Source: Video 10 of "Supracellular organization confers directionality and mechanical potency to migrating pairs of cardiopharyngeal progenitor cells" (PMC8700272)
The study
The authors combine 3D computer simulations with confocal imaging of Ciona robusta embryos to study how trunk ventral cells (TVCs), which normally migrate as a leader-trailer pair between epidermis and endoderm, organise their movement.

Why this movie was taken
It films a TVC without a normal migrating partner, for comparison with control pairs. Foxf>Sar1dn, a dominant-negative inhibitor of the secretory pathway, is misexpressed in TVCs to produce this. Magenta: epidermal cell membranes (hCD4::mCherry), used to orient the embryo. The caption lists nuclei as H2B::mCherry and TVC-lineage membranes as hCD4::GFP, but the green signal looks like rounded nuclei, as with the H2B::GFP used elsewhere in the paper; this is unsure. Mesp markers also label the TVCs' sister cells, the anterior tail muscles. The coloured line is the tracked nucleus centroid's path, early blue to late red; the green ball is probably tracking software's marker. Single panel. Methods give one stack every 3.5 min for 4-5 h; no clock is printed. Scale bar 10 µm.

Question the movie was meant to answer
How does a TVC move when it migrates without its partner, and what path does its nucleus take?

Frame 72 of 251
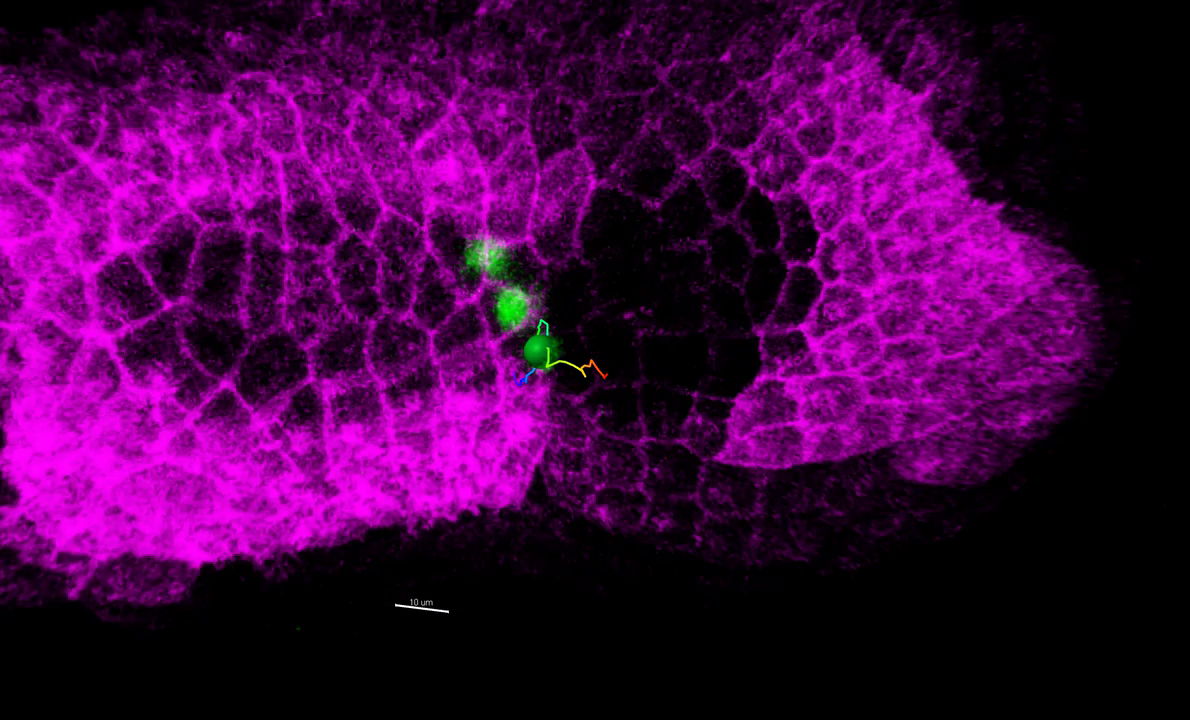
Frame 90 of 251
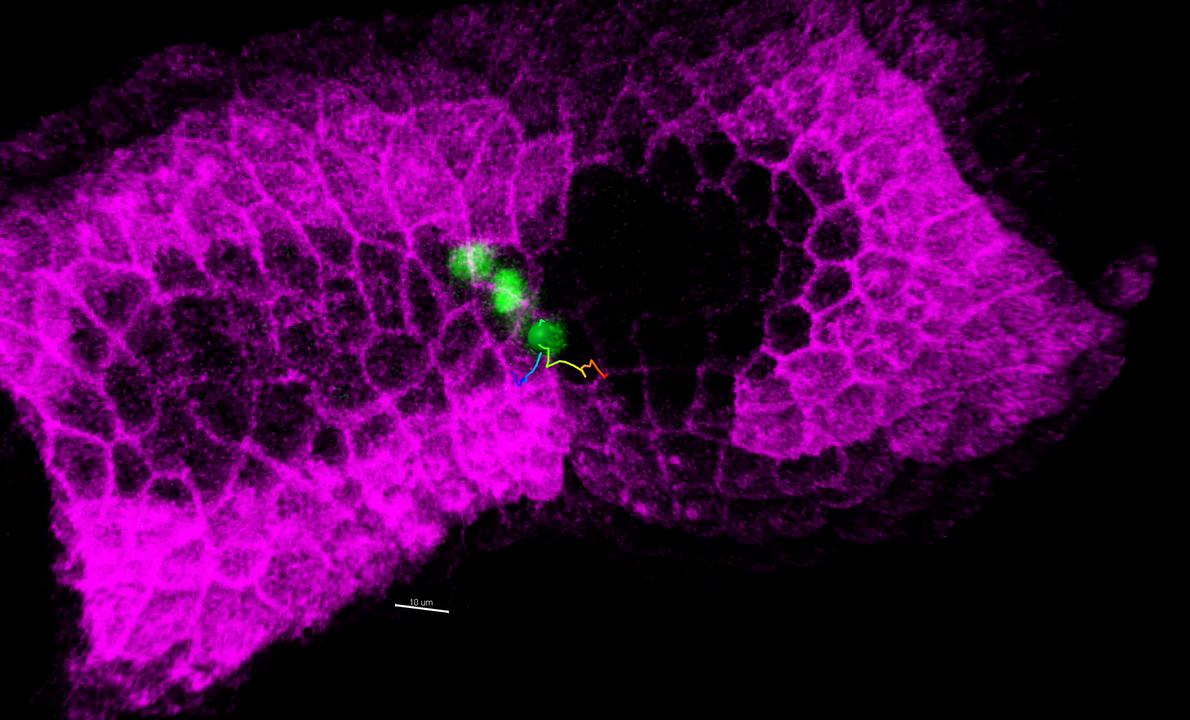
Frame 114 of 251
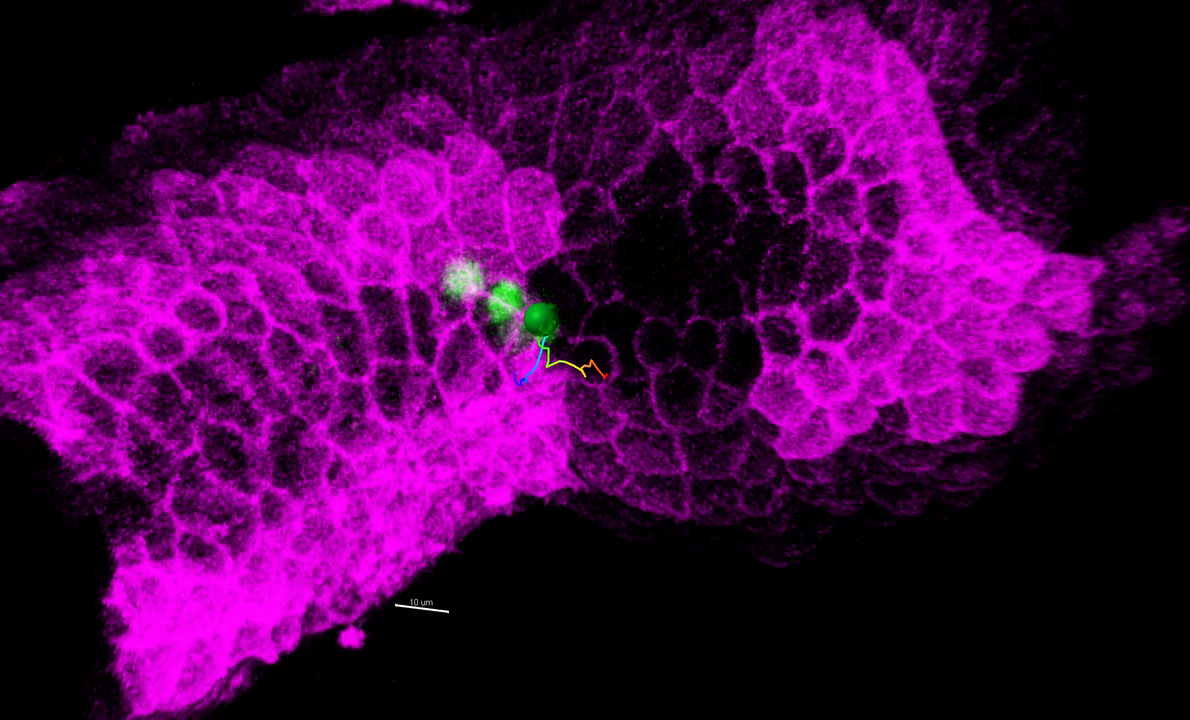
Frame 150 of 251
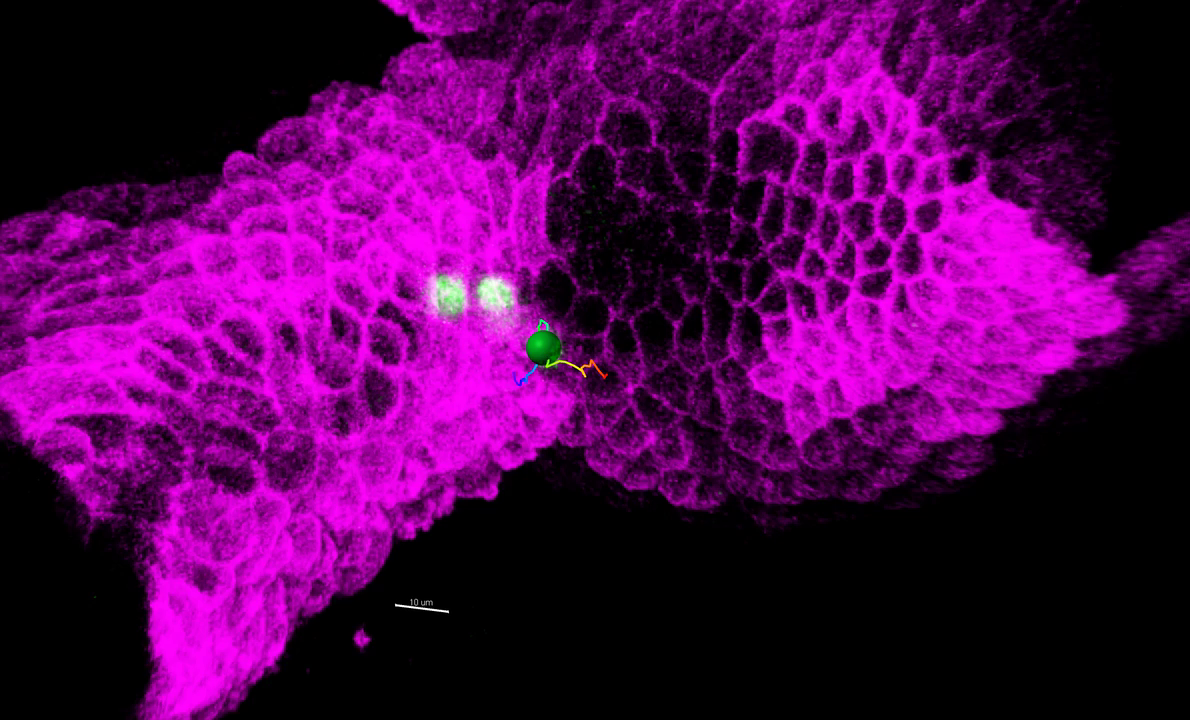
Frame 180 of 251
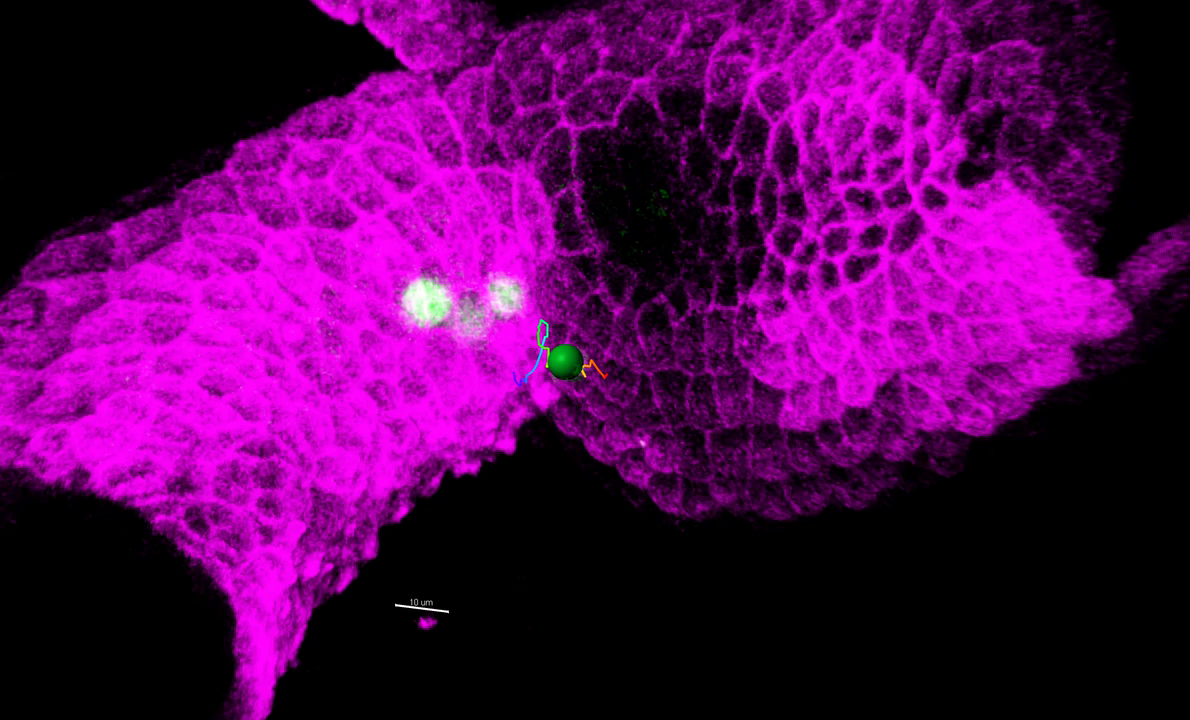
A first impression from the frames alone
The TVC's loop runs along the trunk-tail boundary, and the cell crosses only later. The long axis of the loop is roughly parallel to the abrupt tail-to-trunk epidermal border, and the nucleus stays close to that crease until about 174 before crossing under the trunk epidermis. The earlier notes treat the loop as weak polarity or tissue roll. A further possibility is a barrier or guidance line: the junction may physically confine the TVC, which slides along it until a passage opens or it generates enough force. Crossing comes while the tail is still bending and its ventral tissue narrowing, so a mechanical release is conceivable. In intact pairs a partner might help pass this obstacle; that is a guess.

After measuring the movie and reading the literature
Lone heart progenitor waits at trunk-tail border
In one sea squirt embryo, the nucleus of a lone heart progenitor stayed within about 2 µm of the visible trunk-tail skin border for about an hour, in projection, moving up and then partly back down before crossing into the trunk; whether the border causes this is untested, and a similar wait in a four-cell group suggests ordinary pre-migration timing.

The barrier idea cannot be tested with this movie: it shows one single cell, in projection, with no depth, endoderm or matrix, and the edge is one of reporter brightness. What can be tested is whether the nucleus really stays at that edge.

It does, in this one cell. The movie contains 42 distinct stacks. The nucleus begins about 5-7 µm on the tail side, reaches the edge near frame 69, and lies within 2 µm of it in 18 of 18 stacks to frame 171, about an hour (17 if the poorly fitted last one is dropped). It rises about 12 µm dorsally and falls 9 µm back, mostly within that period, then crosses about 9 µm onto the trunk side by frame 195. Shifted probes return about the imposed offsets. The loop is only loosely parallel to the border: the axes differ by about 25 degrees, which chance would often give.

Several results count against a barrier peculiar to lone cells. Both control tracks in Figure 4D also start with a rise, although they do not retrace. In Video 7 the front cell of a four-cell group waits beside the border for a similar time and shows no border-parallel loop; there the border was judged by eye, the position dipped once, and the cells have altered fate. The paper reports that before migration the pair lies across its future path and needs about 1.5 h to align; the delay here fits if the film starts at that stage, which I infer.

Tissue movement explains part of the path. Ventral-tail and border epidermis moved dorsally by about 40% of the nucleus's rise, while a lateral patch did not. Against pure drift, the excursion persists relative to the nearest muscle nucleus, and the descent runs against the rising ventral edge. Local epidermal motion during the descent could not be measured.

Crossing follows deepening of the crease, with the nucleus-to-ventral-edge gap falling from about 35 to 13 µm. The fall is gradual, the crossing abrupt, and there is one embryo, so mechanical release is only a correlation.

The source plots this type of track, reports lower persistence of single cells and models endoderm resistance; I found no description of a border hold. The nearest earlier paper that I opened describes a constrained path of pairs. Two older key papers were not read. Control Video 9 starts too late to test crossing.

Verdict: the hold is seen; its cause is not. Normal waiting plus tissue movement is most likely, with weak persistence a likely contributor to the return.

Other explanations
Border as physical barrier or guide with later mechanical release: about 12%. For: tight hold in 18 of 18 stacks, abrupt crossing, and crossing after the nucleus-to-ventral-edge gap fell from about 35 to 13 µm. Against: the gap falls smoothly from frame 111 while the crossing is abrupt; n=1; a four-cell group also waits; the loop is about 25 degrees off the border; an epidermal reporter edge is not shown to be a mechanical or matrix border.

Weak persistence of a lone cell, the paper's reading, as the main cause: about 20%. For: lower mean persistence of single TVCs (about 0.35, n=4, against about 0.5-0.55, n=8 each; read from Fig 4D), and the 2 control tracks shown do not retrace. Against: it does not predict the closeness to the border.

Pure tissue roll or viewing drift: about 3%. It accounts for about 40% of the rise but the excursion survives relative to the muscle nucleus. This is not a full 3D registration, so it is not excluded outright.

Tracking error: not favoured; the ball stays with a fuzzy nucleus in the 42 stacks.

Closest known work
PMC8700272 (opened): Fig 4D probably shows this same recording; reports poor persistence and models endoderm resistance. PMC6320373 (opened, passages): tracks TVC pairs against epidermal landmarks, finds a constrained path in controls (n=7) and tumbling when Ddr, integrin or endoderm secretion is impaired, with Col9-a1 at the TVC-epidermis interface; in the passages read, no single cells and no hold at the trunk-tail border. What is left as new: only the measured closeness of one single TVC to the border for about an hour. PMC5061546 (opening of abstract only): boundary cells control a basement-membrane gap for the C. elegans anchor cell; a distant analogy. Gline et al. 2015 and Christiaen et al. 2008, cited by the source, did not come up in searches and were not read.

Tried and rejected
Unrestricted ball matching jumped to muscle nuclei, so a local search was used. Single-band border detection was noisy and was replaced by a line fit with shift tests. Epidermal patch tracking at the ball and on the trunk side in the descent was discarded because the drawn track and ball contaminate the patches; ventral-tail patches in the descent disagreed between patch sizes (-22 and -6 px), so local tissue motion in the descent is unknown. Automatic border detection in Video 7 failed. One script failed. Tests that the barrier claim needs and that could not be run: loop orientation in further single TVCs, 3D tissue registration, gap width and matrix at the border, nuclear deformation during crossing. The stalled partner is probably one of the three other green nuclei; inferred from lineage counts.

